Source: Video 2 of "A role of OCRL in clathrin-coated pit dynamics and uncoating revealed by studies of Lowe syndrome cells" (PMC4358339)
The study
The authors compare cultured skin fibroblasts from a control subject with fibroblasts from a Lowe syndrome patient, which lack OCRL. OCRL removes the 5-phosphate from the membrane lipid PI(4,5)P2 and binds clathrin. They ask what it does in clathrin-mediated endocytosis.

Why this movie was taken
It is the wild-type reference for later movies of patient cells. A live wild-type human dermal fibroblast co-expresses RFP-tagged clathrin light chain (CLC-RFP, marks clathrin coats) and GFP-tagged wild-type OCRL (GFP-OCRLwt). Spinning disk confocal microscopy. Three panels show the same field: left, CLC-RFP in grey; middle, GFP-OCRLwt in grey; right, merge with clathrin red and OCRL green. A white circle in the merge at the start marks one spot; the paper does not say why. The printed clock runs from 00:00 to 05:00, read as min:s; 76 frames, so about 4 s apart (calculated, not stated). The length of the scale bar is not stated for the movie.

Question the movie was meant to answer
How do the clathrin and OCRL signals at individual spots behave over time, and how do they relate to each other, in wild-type cells?

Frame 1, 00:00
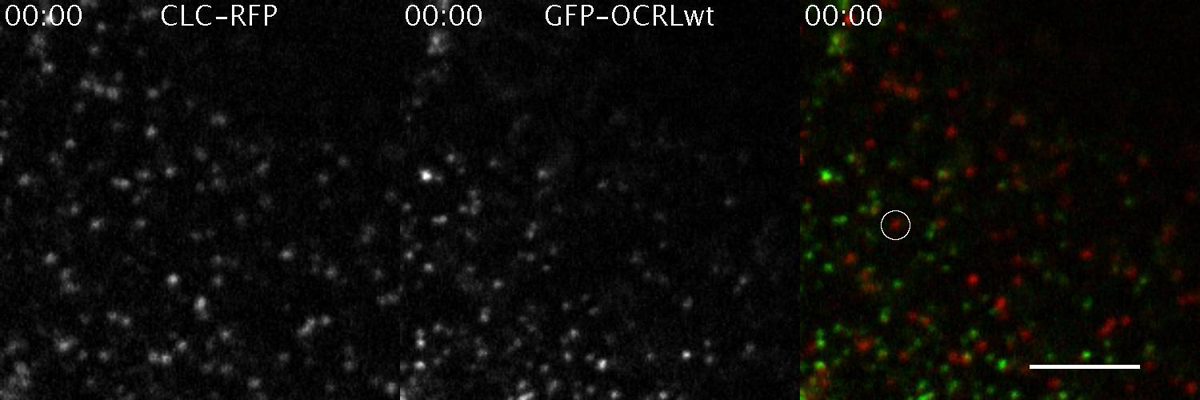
The fibroblast is taking up membrane and receptors through clathrin-coated pits. In these pits, adaptors that bind PI(4,5)P2 recruit clathrin, the coat curves the membrane inward, and dynamin cuts the neck. From other work, loss of PI(4,5)P2 then loosens the adaptors' hold, while auxilin and Hsc70 strip off clathrin. Synaptojanin is the best-known 5-phosphatase for this step; OCRL, which binds clathrin and AP-2 as well as Rab5 and the endosomal adaptor APPL1, could act here too. If it does, the timing of its arrival matters: an enzyme present from the start would work against coat assembly, whereas a late one would suit uncoating.

At this moment the two proteins occupy largely separate structures. CLC-RFP marks many small spots of varied brightness, probably mostly coated pits at different stages, though clathrin on endosomes could look the same. GFP-OCRLwt forms its own spots, most with little clathrin, which are probably early endocytic vesicles or endosomes. Only a minority of spots carry both signals, and some of these may be unrelated neighbours blurred together. The circled coat has clathrin but no OCRL above background, so clathrin can be present without detectable OCRL. One frame cannot tell whether that coat is young, long-lived or about to recruit OCRL.

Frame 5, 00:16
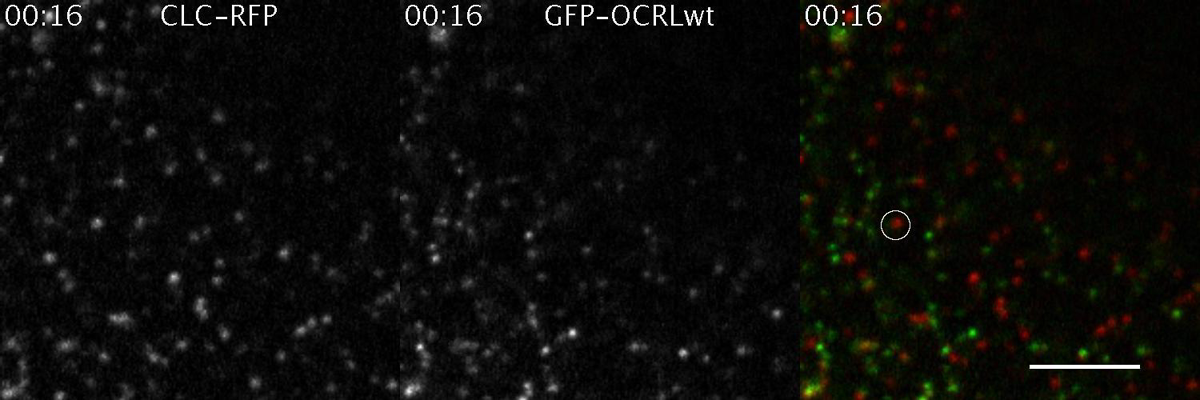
The two proteins are now separated by behaviour as well as position. Most clathrin coats stay where they were for the whole 16 s, as expected of pits fixed in the plasma membrane, where coats typically take tens of seconds or longer to mature. Many OCRL spots, in contrast, shift, appear or vanish between 4 s samples; the brightest one at the start is gone from its place by 00:04. That suits OCRL on small, mobile endocytic vesicles or endosomes moving along the cytoskeleton or out of the focal plane, although rapid release of OCRL from a membrane would look the same. A few OCRL spots barely move, so this pool is mixed, perhaps including tethered or docked vesicles.

The circled coat holds its position and keeps its clathrin, perhaps gaining a little, with still no OCRL above background. It has therefore lasted at least 16 s without detectable OCRL, so stable clathrin alone does not recruit visible amounts of the enzyme. Whether OCRL arrives later remains open.

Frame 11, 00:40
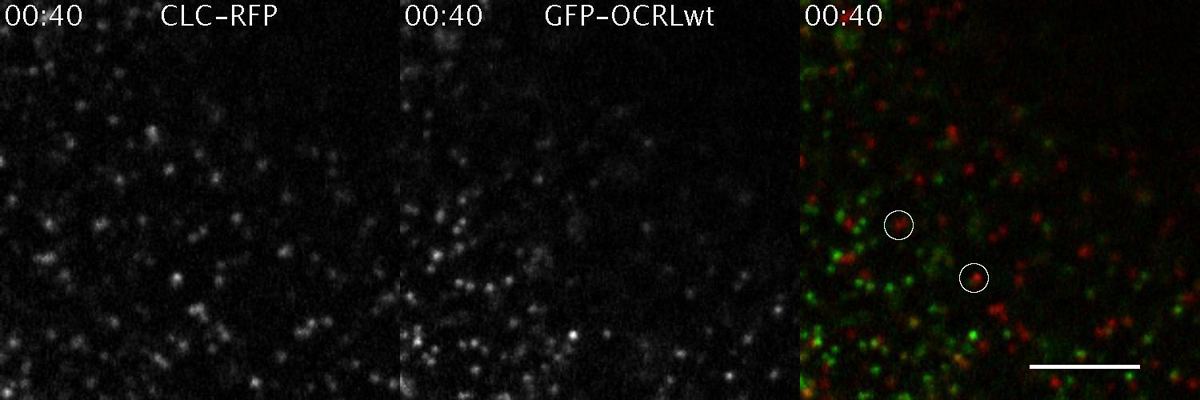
The first circled coat is changing shape and may be nearing the end of its life. It holds clathrin in one place through 00:36, then at 00:40 its peak drops by about a third while the total clathrin at the site hardly changes: the coat has spread out, and the circle moves to follow it. A pit starting to pinch off, or one coat resolving into two, would do this, but one sample cannot exclude flicker. OCRL does not clearly rise above the faint local background there, so a burst of recruitment has not yet been seen.

The second circled coat, already present before it was marked at 00:20, keeps strong clathrin to 00:40 without a distinct OCRL spot on it. Long clathrin-only phases are thus not peculiar to one pit.

Elsewhere OCRL spots keep shifting and regrouping, while one bright spot stays put, supporting a mixed pool. Below the circled coats, an OCRL spot touches a clathrin spot around 00:32, is separate at 00:36 and overlaps it again at 00:40. That is either a vesicle brushing past repeatedly or OCRL beginning to engage the coat, so brief overlap alone cannot count as recruitment; OCRL must stay on a tracked coat.

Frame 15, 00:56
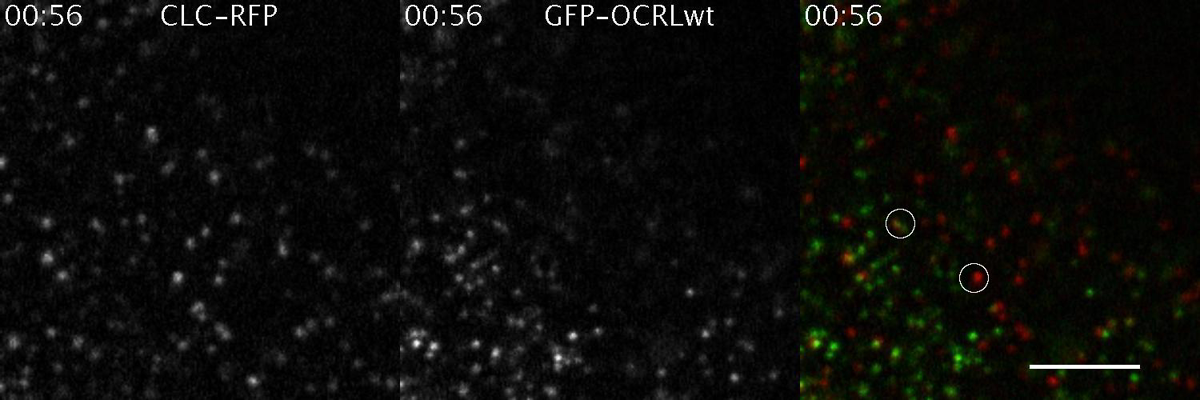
OCRL now appears on a coat that has been tracked without it. The first circled coat remains clathrin-only through 00:48, a small OCRL patch overlaps it at 00:52, and both signals remain there at 00:56, with clathrin modest and OCRL slightly elongated. About 50 s of clathrin therefore precede detectable OCRL. This order suits late recruitment, perhaps as the pit pinches off and the new vesicle begins to uncoat, when PI(4,5)P2 removal would be useful; in mouse fibroblasts OCRL1 was recruited only after scission (PMC3062526). Two samples cannot yet exclude a visiting vesicle, since another OCRL spot lies just beside the coat at 00:48 and 00:52. Continued overlap followed by clathrin loss would strengthen the case.

The change at 00:40 was not the coat's disappearance. Clathrin stays spread into an elongated, two-lobed shape at 00:44 and 00:48 with its total unchanged, so the coat had rearranged, or resolved into two close coats, shortly before OCRL arrived.

The second circled coat keeps strong clathrin with no distinct OCRL. Below both, the spot whose OCRL came and went around 00:36 carries both signals at 00:44 and 00:48, then loses most of each by 00:52, which looks more like a short hand-over than a chance pass. OCRL's arrival is thus not synchronised across the cell and probably depends on each coat's own stage.

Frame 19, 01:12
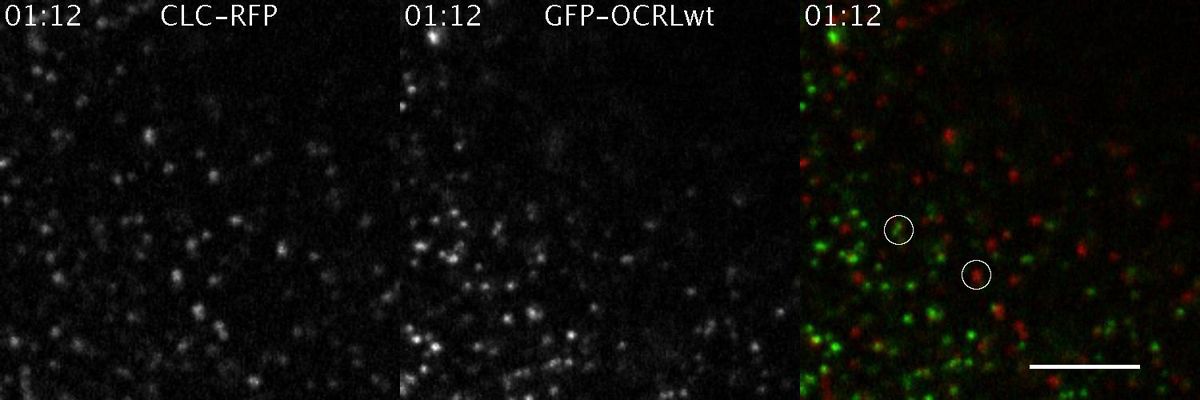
The first circled coat is now probably passing from a clathrin-coated pit to an OCRL-bearing vesicle. OCRL stays with it in every sample from 00:52 to 01:12 and becomes clearer from 01:04, while clathrin weakens until OCRL dominates, perhaps with a trace of coat left. Twenty seconds of shared position make a passing vesicle less likely, and the slight drift would suit a vesicle freed from the plasma membrane. OCRL there could remove PI(4,5)P2 and loosen the adaptors as Hsc70 and auxilin strip clathrin, but this movie does not measure the lipid or scission. The OCRL patch stays elongated, so two close vesicles cannot be excluded.

The second circled coat still has clathrin without distinct OCRL, perhaps dimming slightly. It serves as an internal comparison: clathrin fell strongly only where OCRL had arrived.

Elsewhere, several OCRL spots gather by 01:04 and a brighter one appears close by at 01:08, perhaps through vesicle clustering or fusion, though 4 s sampling cannot show which.

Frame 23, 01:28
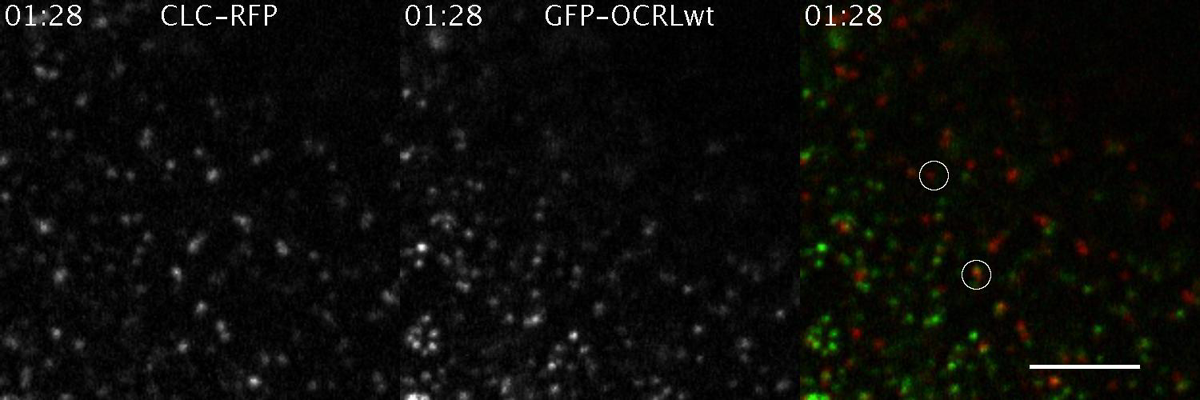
The first circled site has finished its sequence: clathrin falls first, and OCRL remains as a clathrin-poor spot through 01:20 before vanishing by 01:24. OCRL therefore stayed about 30 s, outlasting most of the coat. The vesicle probably either shed OCRL or moved out of focus; its loss within one 4 s sample does not tell us which.

The second coat now seems to enter the same late phase. OCRL is only marginal beside it at 01:20, overlaps it at 01:24 and is clearer at 01:28, while clathrin remains strong. This follows more than a minute of clathrin alone, so the order repeats but the waiting time differs, as expected if coat maturation triggers recruitment. The possible dimming noted at 01:12 was probably flicker. A nearby group of uncircled coats shows a different pattern: OCRL has sat on its edge since about 00:56 and by 01:24 lies over the remaining clathrin, which has not fallen. One member of the group may have budded there, or an OCRL-bearing vesicle may be docked beside it.

A third site, circled from 01:16, holds faint clathrin that roughly doubles by 01:28 without distinct OCRL, probably a coat beginning to assemble.

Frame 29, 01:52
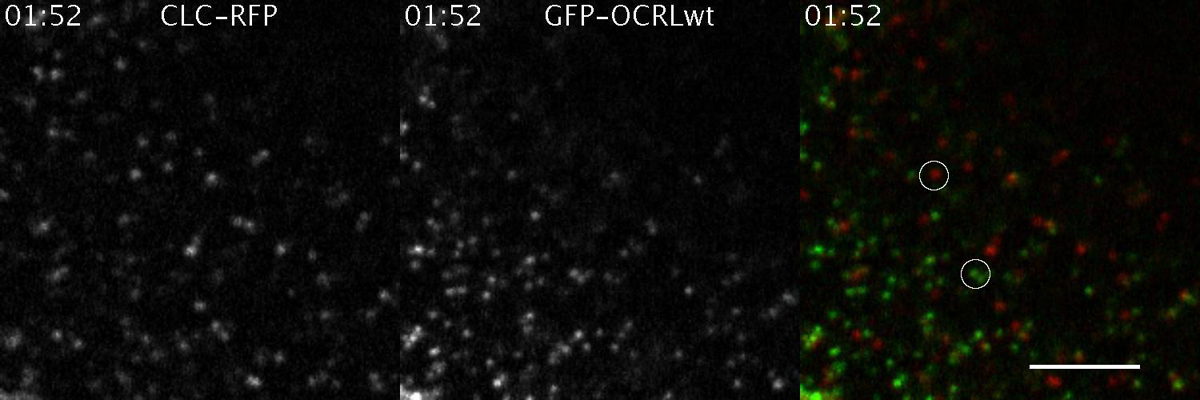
The second tracked coat has now gone through the same hand-over as the first. OCRL strengthens on it from 01:28 to 01:36 while clathrin falls sharply, to about a quarter of its earlier peak by 01:40. Some clathrin shows again at 01:44 and 01:48 beneath the OCRL and is near background only by 01:52, so the two share the site for about 24 s from 01:24, after more than a minute of clathrin alone. Neighbouring coats keep their clathrin, so bleaching or a general focus change is unlikely. Repetition at a second site supports recruitment linked to coat maturation, with scission and uncoating probably close to OCRL's arrival, although the movie cannot show that OCRL causes clathrin loss.

OCRL stays bright to 01:44, then dims and becomes a double spot by 01:52. OCRL may be leaving the membrane, or the vesicle may have met another OCRL-bearing one.

The nearby uncircled group gives the contrast: its OCRL is gone by 01:36, yet clathrin remains through 01:52. OCRL can therefore leave without the whole clathrin structure disappearing. One vesicle budding from a persisting coat would explain this; in mouse fibroblasts about half of scission events leave the clathrin structure behind (PMC3062526).

The third site gains clathrin gradually without lasting OCRL, supporting a growing coat. Elsewhere, a ring-like OCRL group compacts and then loosens, perhaps vesicles jostling or patches on a larger endosome.

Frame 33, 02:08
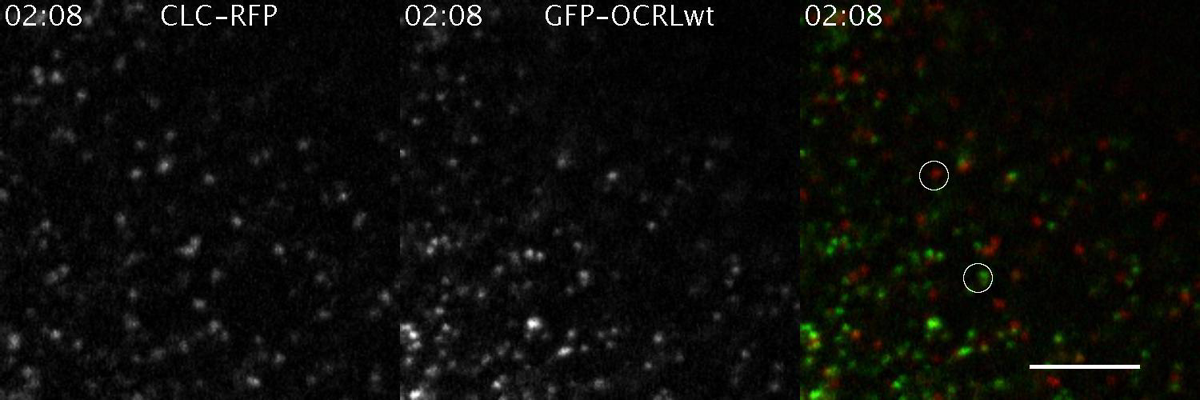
The second tracked site keeps its OCRL well after its coat has gone. Its double OCRL spot at 01:52 and 01:56 becomes one brighter, somewhat elongated spot at 02:00 and stays there to 02:08 with almost no clathrin. OCRL has now been present for about 44 s, against about 30 s at the first site. The recovery weakens the earlier suggestion that OCRL was leaving the membrane; two OCRL-bearing vesicles probably came together, by docking or fusion. OCRL thus also seems to belong to the uncoated vesicle, perhaps held by Rab5 or APPL1 once clathrin is lost.

Deeper in the OCRL-rich region, a loose OCRL group gathers into a bright cluster by 02:00, is two-lobed at 02:04 and compact at 02:08, with little clathrin. Endosome clustering or fusion would explain this.

The third site keeps modest clathrin without distinct OCRL, now over 50 s after marking. A nearby coat shows OCRL overlap at 02:08, but one sample cannot establish recruitment.

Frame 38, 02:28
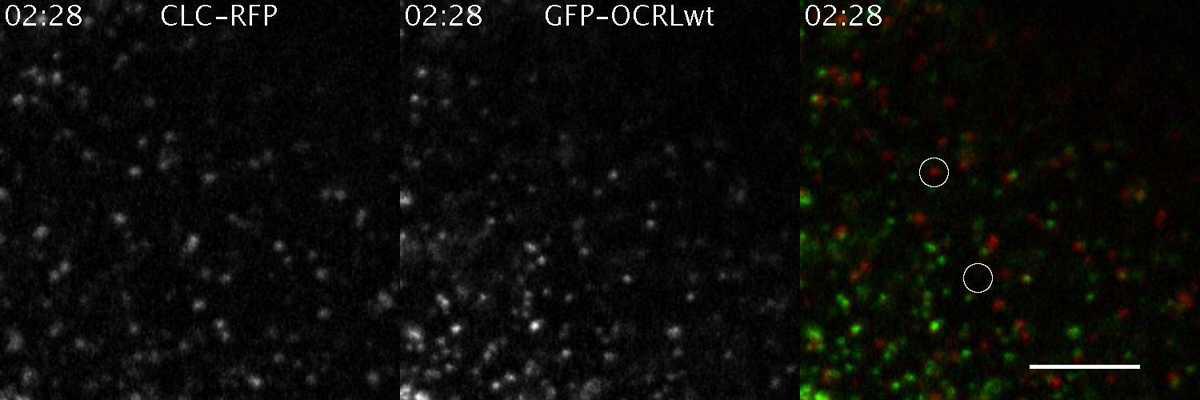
OCRL leaves the second tracked site, completing its sequence: its spot stays clear to 02:12, weakens at 02:16, is faint by 02:20–02:24 and is gone at 02:28, with no distinct coat returning. OCRL therefore lasted about a minute, more than half of it after clathrin was lost. This fade over several samples would suit gradual release as the vesicle's membrane identity changes, although slow drift out of focus would look similar.

The third site keeps its clathrin without distinct OCRL, now 72 s after marking, so this coat has probably not reached the late stage. The nearby coat noted at 02:08 does not make a hand-over: its OCRL is diffuse, lies mostly to one side and fades by 02:24, while its clathrin, after a one-sample rise at 02:08, stays at about its earlier level to 02:28. A blurred OCRL-bearing vesicle beside or above the coat explains this better than recruitment, and shows why overlap without clathrin loss should not be counted.

In the OCRL-rich region, the compact cluster splits into two spots by 02:12 and tightens again by 02:24. That argues against its earlier compaction being completed fusion; reversible docking or clustering of endosomes fits better.

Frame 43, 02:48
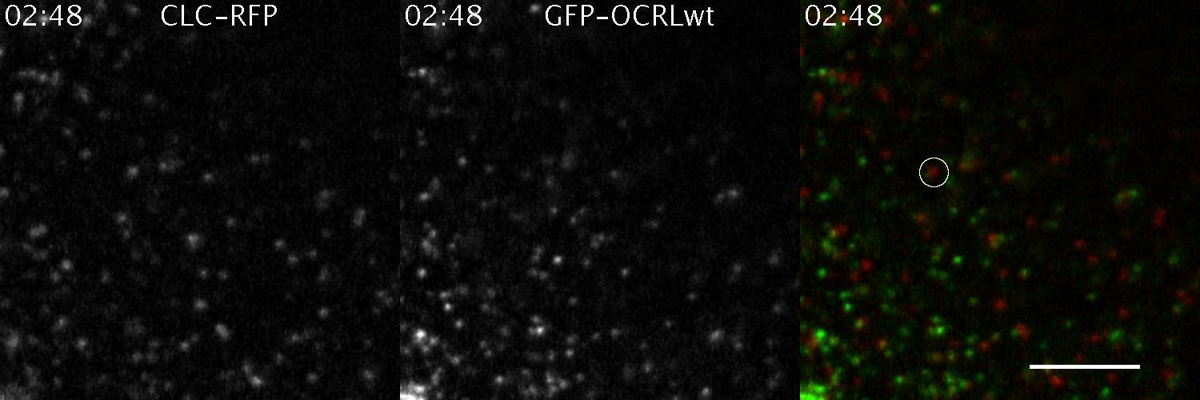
The third tracked coat is still in its clathrin-only phase. It dips briefly at 02:32, recovers, and at 02:48 still carries modest clathrin with no distinct OCRL of its own, 92 s after it was marked. The clathrin-only wait therefore varies widely between sites, which fits recruitment set by each coat's progress rather than a fixed delay. A stalled or abortive pit, or clathrin on an endosome, remains possible.

Near the cell's thinner side, an uncircled coat makes a hand-over like the earlier ones. It holds steady clathrin with only weak OCRL to 02:32; its clathrin drops to near background by 02:36–02:40, just as OCRL becomes distinct at 02:36 and stays to 02:48. Diffuse clathrin remains beside it, so the loss is local, although neighbouring spots are close.

In the OCRL-rich region, the compact cluster brightens at 02:32, then divides into two or more touching spots from 02:36, again favouring reversible docking. One OCRL spot drifts slowly away from a close neighbour until about 02:44, probably a vesicle leaving a tether.

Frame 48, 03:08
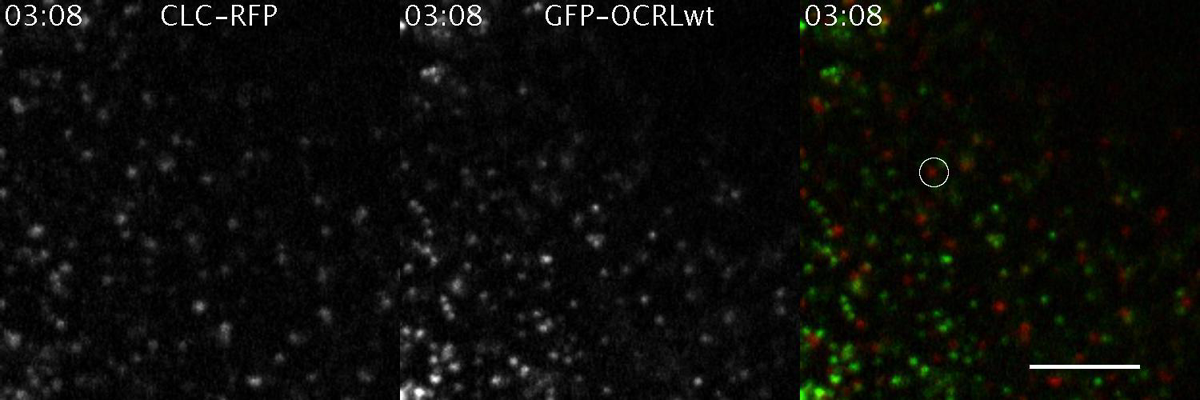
An uncircled coat in the middle of the cell now appears to make the hand-over seen at the first two tracked sites. It carries strong clathrin with only faint OCRL at 02:48; OCRL rises from 02:52, while clathrin falls to less than half by 03:08, and OCRL remains. That extends the pattern to a coat not chosen for tracking, although other OCRL spots close by could contribute. A cleaner case may be starting at another uncircled coat toward the OCRL-rich region: it has clathrin alone to 03:00, then OCRL at 03:04 and 03:08 as its clathrin begins to drop.

At the site near the thinner side, OCRL is brightest around 02:52–03:00, well after clathrin has gone, and is weakening by 03:08, so its association there is also transient.

The third tracked coat keeps its clathrin without distinct OCRL 112 s after marking, still waiting or stalled.

In the OCRL-rich region, three OCRL spots hold a short chain for about 20 s, and a brighter spot at one end diffuses by 03:08. They are probably vesicles tethered along a cytoskeletal track, or OCRL domains on one elongated endosome.

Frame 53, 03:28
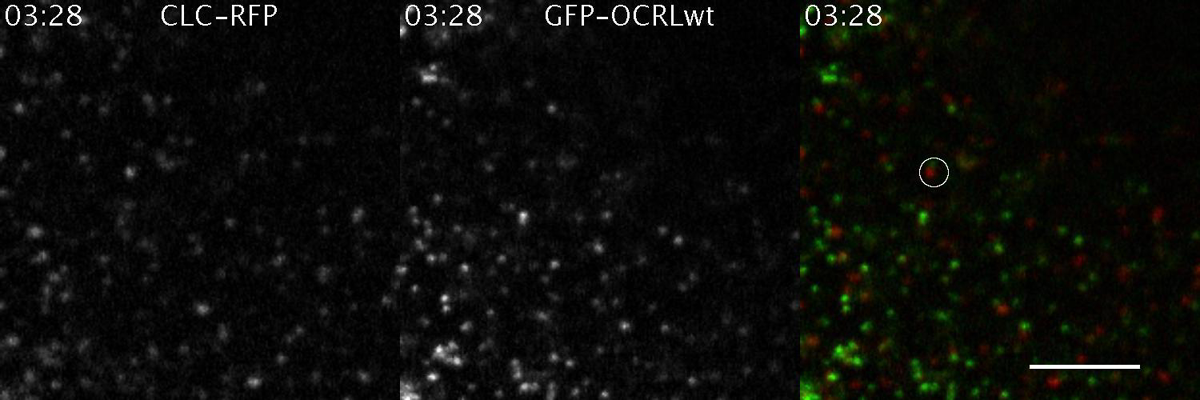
The third tracked coat now meets OCRL for the first time, but it has not completed a hand-over. Only weak OCRL lies beside it until 03:16; a distinct spot touches its edge, partly overlapping it, at 03:20 and 03:24, then is much weaker at 03:28, while clathrin remains strong. Either recruitment is just beginning after some two minutes of waiting, or an OCRL-bearing vesicle touched the coat and left. Because clathrin did not fall, brief OCRL contact alone is not enough to mark uncoating.

Two uncircled coats make clearer transitions. The one just below the third coat has clathrin without distinct OCRL at 03:08; OCRL appears there around 03:12 and brightens to 03:28 as clathrin weakens. The one toward the OCRL-rich region, which gained OCRL from 03:04, has lost most of its clathrin by 03:16 while OCRL doubles and stays as a compact spot in the same place to 03:28. Both repeat the late-arrival order, though scission itself remains unseen.

In the OCRL-rich region, the three-spot chain resolves into two spots by 03:20, while OCRL spots nearby gather into a clump by 03:28. Vesicles detaching and re-tethering would explain both.

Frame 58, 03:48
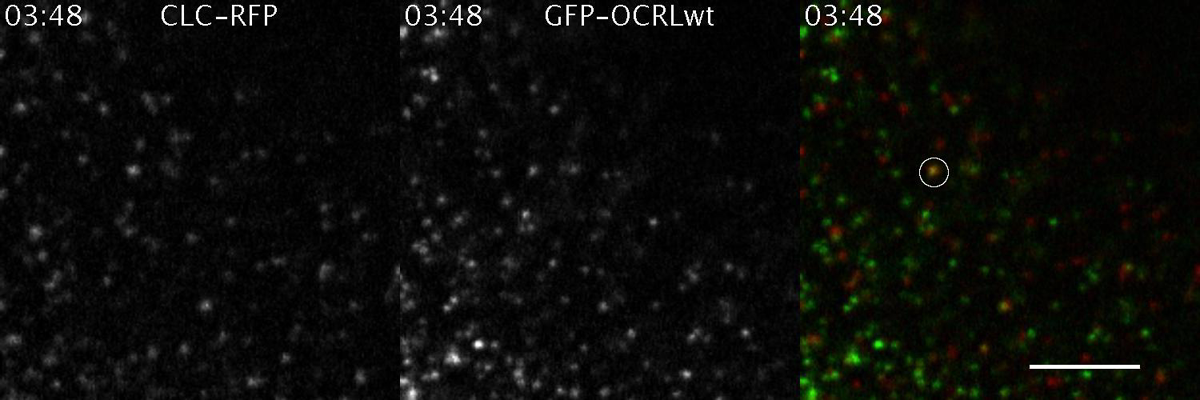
The third tracked coat has probably now recruited OCRL. After the weak signal at 03:28, OCRL returns at the coat's edge at 03:32 and 03:36, then moves onto it: from 03:40 to 03:48 the two signals share one centre. This approach followed by steady coincidence makes the contact at 03:20 look less like a vesicle that simply left. It could be recruitment that began at one side of the coat, or an OCRL-bearing vesicle that docked. Clathrin has not yet fallen and is if anything slightly stronger, so the coat is in the shared phase that preceded clathrin loss at the first two sites. It waited over two minutes, so the order repeats although the delay differs. A docked vesicle remains possible until clathrin drops.

Just below this coat, a bright OCRL spot holds until about 03:40, then dims and becomes a few smaller spots by 03:48, probably by OCRL release or vesicle separation.

In the OCRL-rich region, the clump stretches at 03:36 and re-compacts, while a nearly stationary neighbour with little clathrin brightens steadily. That neighbour may be gaining OCRL or moving into focus. A close OCRL pair stays together throughout, as tethered vesicles would.

